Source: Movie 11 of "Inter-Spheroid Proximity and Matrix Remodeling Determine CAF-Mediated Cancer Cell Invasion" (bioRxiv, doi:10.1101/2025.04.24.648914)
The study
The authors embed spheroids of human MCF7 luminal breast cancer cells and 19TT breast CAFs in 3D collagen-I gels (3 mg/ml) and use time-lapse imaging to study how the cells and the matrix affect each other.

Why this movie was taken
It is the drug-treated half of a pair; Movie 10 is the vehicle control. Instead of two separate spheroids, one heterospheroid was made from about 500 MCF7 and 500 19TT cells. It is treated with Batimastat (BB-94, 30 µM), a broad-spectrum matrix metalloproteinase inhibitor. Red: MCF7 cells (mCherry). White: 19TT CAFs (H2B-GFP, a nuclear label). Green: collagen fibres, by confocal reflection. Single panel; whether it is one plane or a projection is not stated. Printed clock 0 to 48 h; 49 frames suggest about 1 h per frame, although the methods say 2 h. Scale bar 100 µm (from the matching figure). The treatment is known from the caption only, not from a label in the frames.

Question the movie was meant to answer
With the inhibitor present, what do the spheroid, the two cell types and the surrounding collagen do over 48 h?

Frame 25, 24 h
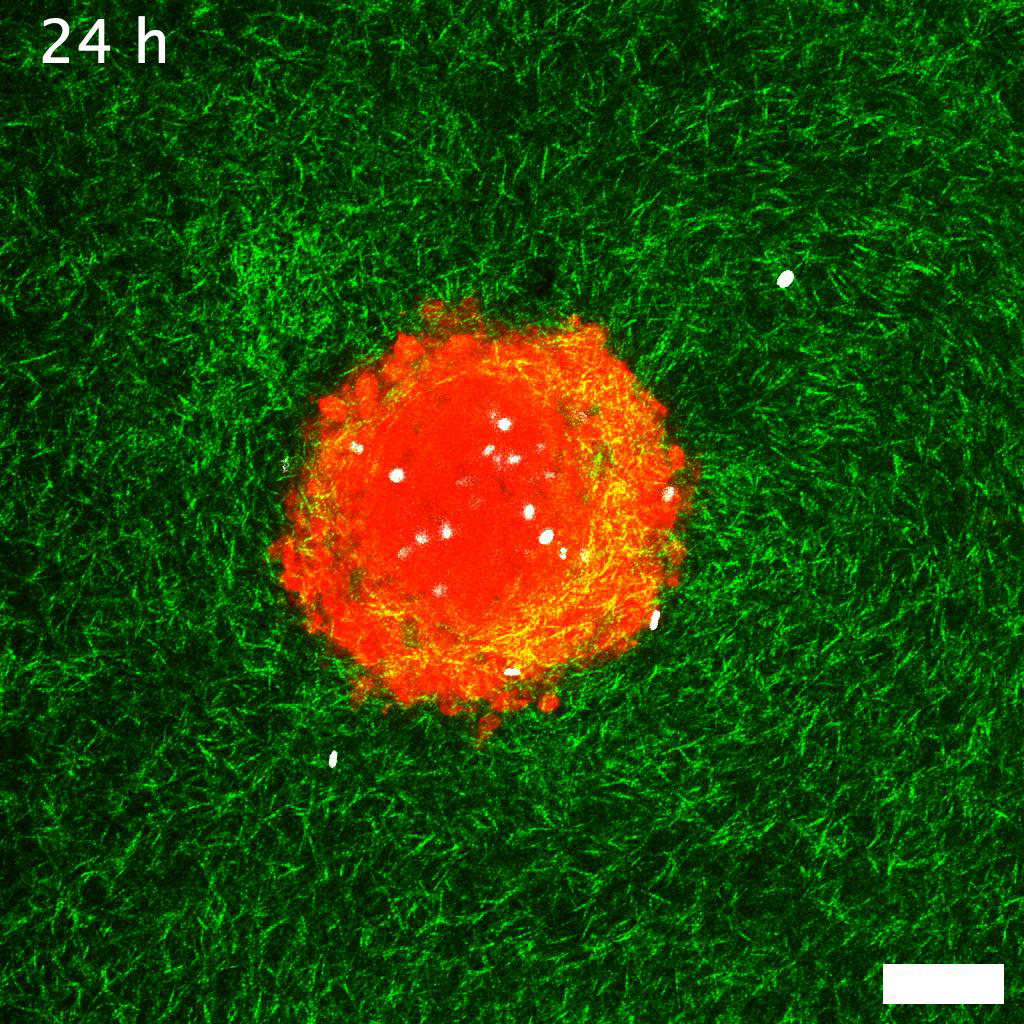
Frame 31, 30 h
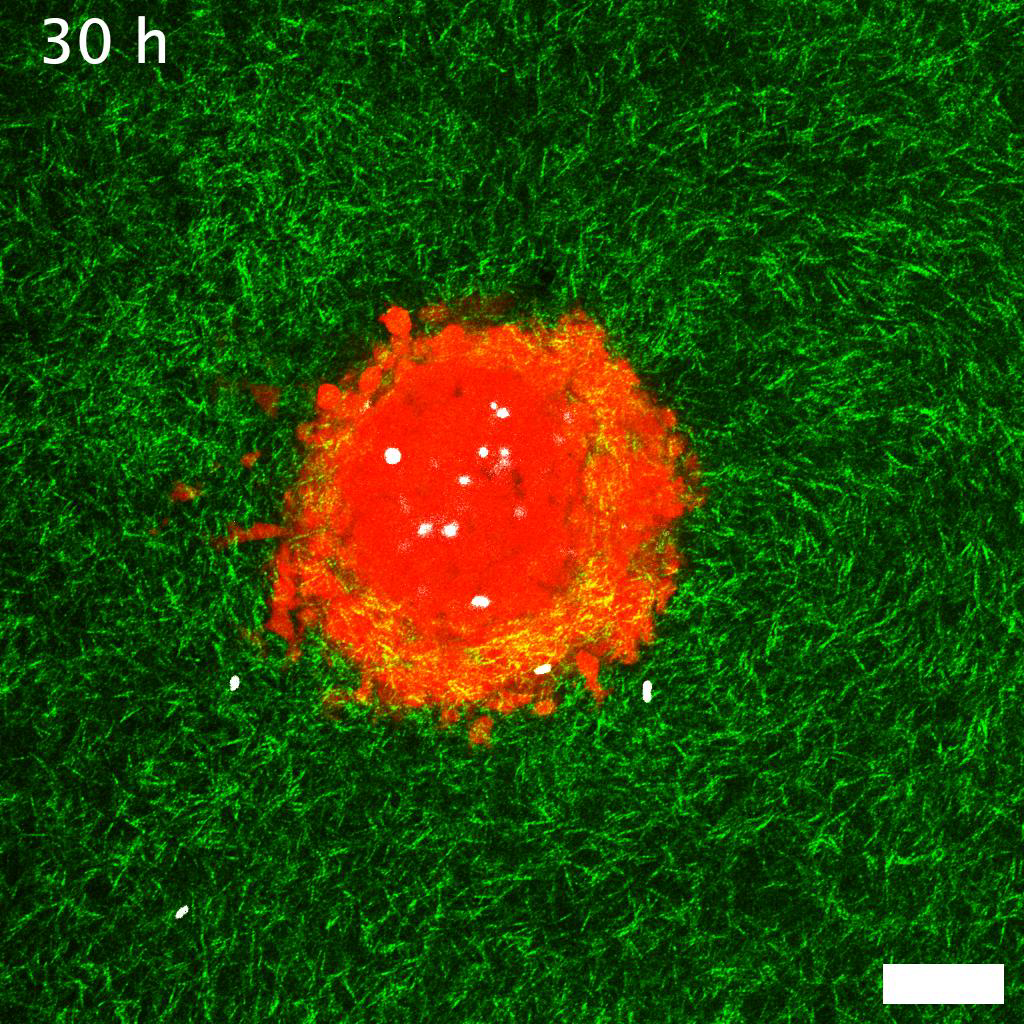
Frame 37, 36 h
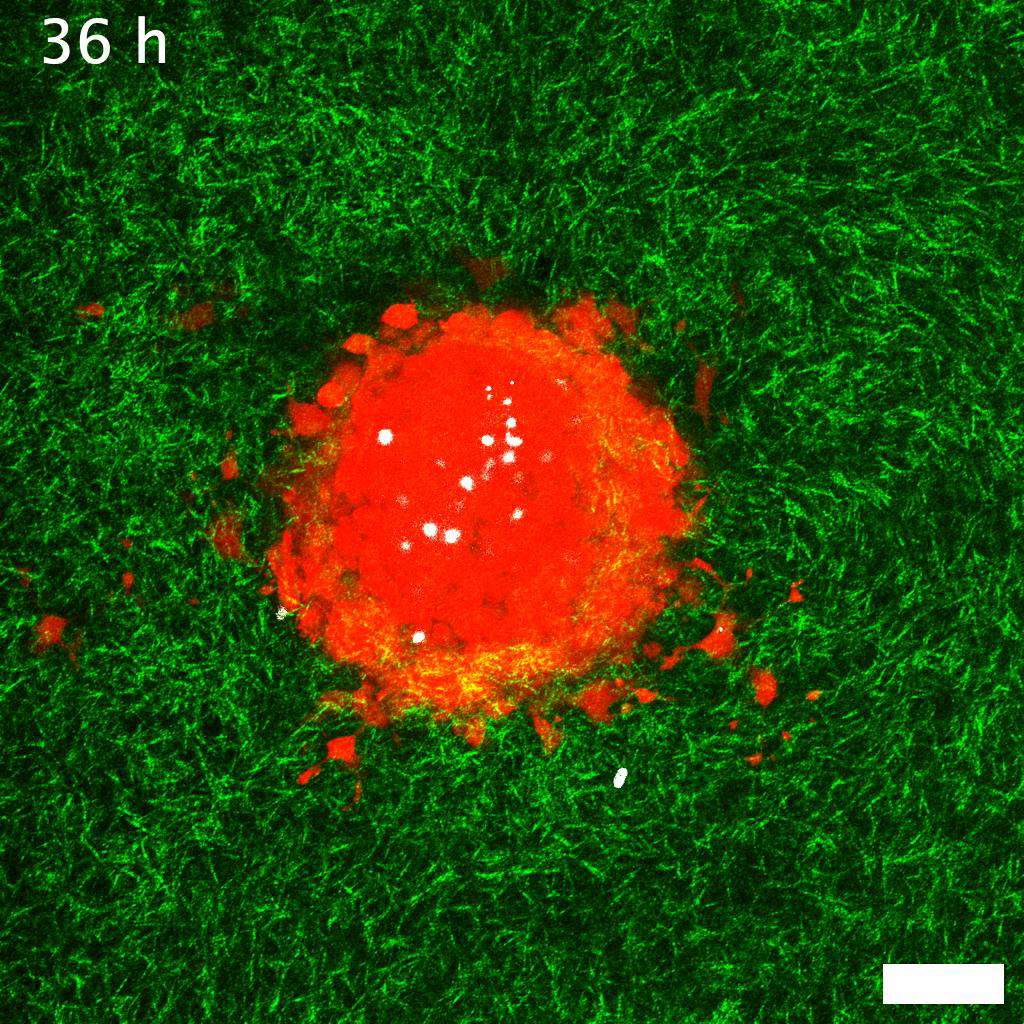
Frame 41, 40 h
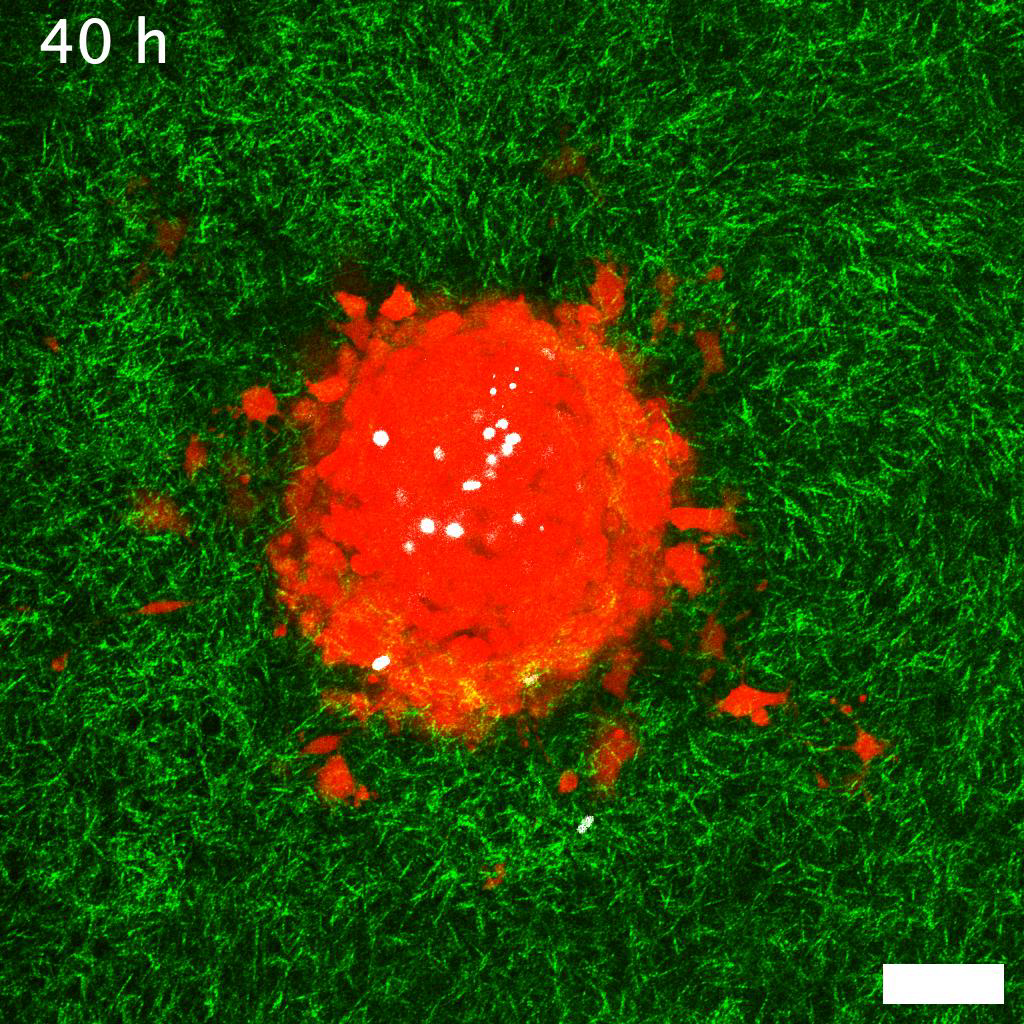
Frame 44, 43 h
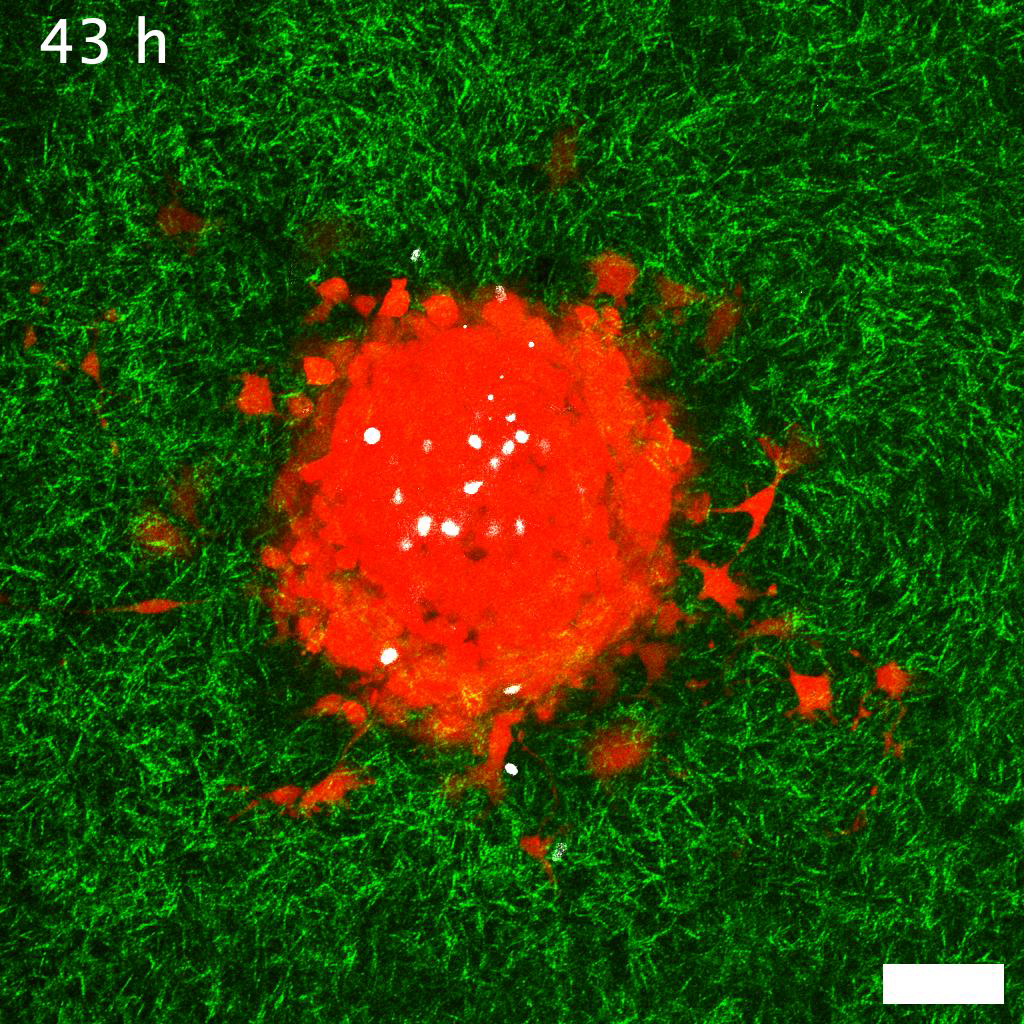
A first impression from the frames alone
MCF7 outgrowth, loss of shell fibres and near-rim collagen thinning begin in one window, as if a brake is lifted. After about a day of cohesion, MCF7 extension (26–27 h), loss of fibres over the rim (about 28–36 h) and thinning beside the rim (30–36 h) all start close together. The delay may be the time needed for a slower, protease-independent route, or it may mark loss of effective Batimastat by depletion, binding or breakdown. The second would change the reading from escape despite inhibition to escape after inhibition fades.

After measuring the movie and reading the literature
Late collagen thinning around an inhibitor-treated spheroid
In one mixed tumour-fibroblast spheroid given a protease blocker, collagen signal at the rim rises for about a day and then falls while single cancer cells spread out, but the fall starts at different times on different sides, and its cause, including whether the drug wore off, was not tested.

What cannot be tested comes first. There is one movie of a Batimastat-treated mixed spheroid, no cleavage or activity readout and no redosing, so the cause of the change stays open.

What is seen is real. For about a day the collagen creeps inward at about half a micrometre per hour, and fibre signal over and beside the rim rises by about 30% (21). It then falls: rim fibres pass below 90% of peak at 28 h, collagen 10-60 um outside at 32 h, ending at 0.29 and 0.55 of the start (0.34 and 0.62 without far-field normalisation; 12, 21). Red area outside the body turns up at 29.5 h (21). Close views show gaps beside single MCF7 cells (28). The far field gives no sign of a focus jump (12, 22), but the spheroid may thicken through the plane and hide some rim fibres (27).

'One window' is half right. Rim collagen falls at 24-28 h in 7 of 12 sectors and at 30-37 h in 5 of 12, so one side leads the other (20). The body grows from the start with no hinge near 26 h (21). At 40 h the near-rim deficit lies close to visible cells and is absent 25-40 um away; only at 48 h is it general (20). This points to local action by cells, but also allows shading by cells. The inward creep pauses at 36-40 h and then partly returns (27).

The vehicle spheroid loses rim and near-rim fibres from 9-15 h (21). Measured as the fall to 75% of peak, the treated movie lags by 18-21 h in 9 of 9 distance bins; measured as the end of the plateau, the lag is 12-18 h (20). In the control the body fills the bins as they darken, while under drug most thin with little visible red (20). I therefore do not claim the same process shifted in time.

Drug fading, about 25%, remains possible. Against it stand the sector spread, growth far below control, early MCF7 exit in Figs 5A and S4A (32, 33), and CAF-zone collagen kept to the last frame of the one BB94 two-spheroid file (23). That file has no clock and another geometry, and its body still tripled. I favour local opening under incomplete inhibition or by pulling, at about 45%; proteolysis is not shown.

The paper reports dissemination and reduced expansion but not this timing or thinning, and plots void fraction under drug only to 24 h (14, 16, 19, 32). Delayed invasion under MMP inhibitors is known (PMC10753497, 34). New here is one time course. Useful next steps are a collagen-cleavage stain at 12, 24, 36 and 48 h and redosing at 20 h in several spheroids.

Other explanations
1. Loss of effective Batimastat near 24-28 h (about 25%). For: sharp fringe hinge; 7 of 12 sectors together; 18-21 h lag at t75; drug put in the medium, no redosing or activity assay described (18). Against: sector spread; growth never reaches control pace; in the BB94 two-spheroid file CAF-zone texture is 1.31x far field in the last frame, against 0.45 in the vehicle file (23). Limits: one file each, no clock, identity and duration matched to Fig. 5A by eye (33), different geometry. The void measure is contaminated: the vehicle file starts at 30e3 um2 (dark corner) and runs 20e3 to 57e3; BB94 stays at or below 3.5e3. In the BB94 file near-MCF7 texture dips (0.90 to 0.72, back to 0.96) and the body still grows 3.0x (vehicle 3.3x), so inhibition of growth there is weak.
2. Optics and geometry (about 20%): spheroid thickening, out-of-focus cells shading reflection, fibres turned or pulled out of plane (Fig. S3 caption, 17). For: core growth (27), deficit hugging red cells at 40 h (20), blurred red cells. Against: gaps with sharp fibres around them (28), stable far-field correlation (22), uniform deficit at 48 h (20).
3. Outward pushing (about 5%): flow is inward until 44 h; outward 0.5 +/- 0.4 um/h beside the rim at 44-48 h (27).
4. Protease-independent passage without collagen removal (about 5%): fits early exit, not the lasting gaps.

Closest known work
Nearest, opened in passages: PMC10753497 (34). GM6001 on MV3 spheroids between collagen layers, about 90% less collagen degradation; its Discussion states that motility into dense matrix without MMPs is 'delayed or even abrogated'. Same: delay under a broad inhibitor. Left as new here: only the gain-then-loss time course in a CAF-MCF7 heterospheroid, n=1.
Also opened in passages: PMC9953393 (37), MT1-MMP substrate with marimastat in spheroids over 48 h, other cells; PMC4116160 (39), fibroblast/A549 heterospheroids, no MMP-inhibitor passage found; PMC6342997 (38), mixed microspheroids, no inhibitor time course found; PMC5070195 (35), MCF-7 with BB-94 as reagent, no comparable time course seen.
Search results only, not opened: PMC2519089, PMC2816649. Seven searches (24-26, 29-31, 36) gave no title or opening describing timed collagen clearing after a day under Batimastat.

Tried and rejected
Single synchronous onset: not supported (spread 24-37 h), though 7 of 12 rim sectors agree within 4 h (20). Change point in body area near 26 h: not found (21). Constant 20 h lag to control: threshold-dependent, withdrawn as a main claim (20, 21). Cell-independent depletion: holds only at 48 h, not at 40 h (20). Drift or defocus as sole cause: no step in far-field texture or patch correlation (12, 22). Outward pushing: flow inward until 44 h (27). Correlation with frame 1: useless once fibres move (12). Integer-pixel flow replaced by subpixel (22, 27). Positive control: the radial measure detects the obvious clearing in Movie 10 (12, 20). Inward collagen drift is about 2-3 times slower in Movie 11 than in Movie 10 from 4 to 24 h (27); one spheroid each, not pursued.

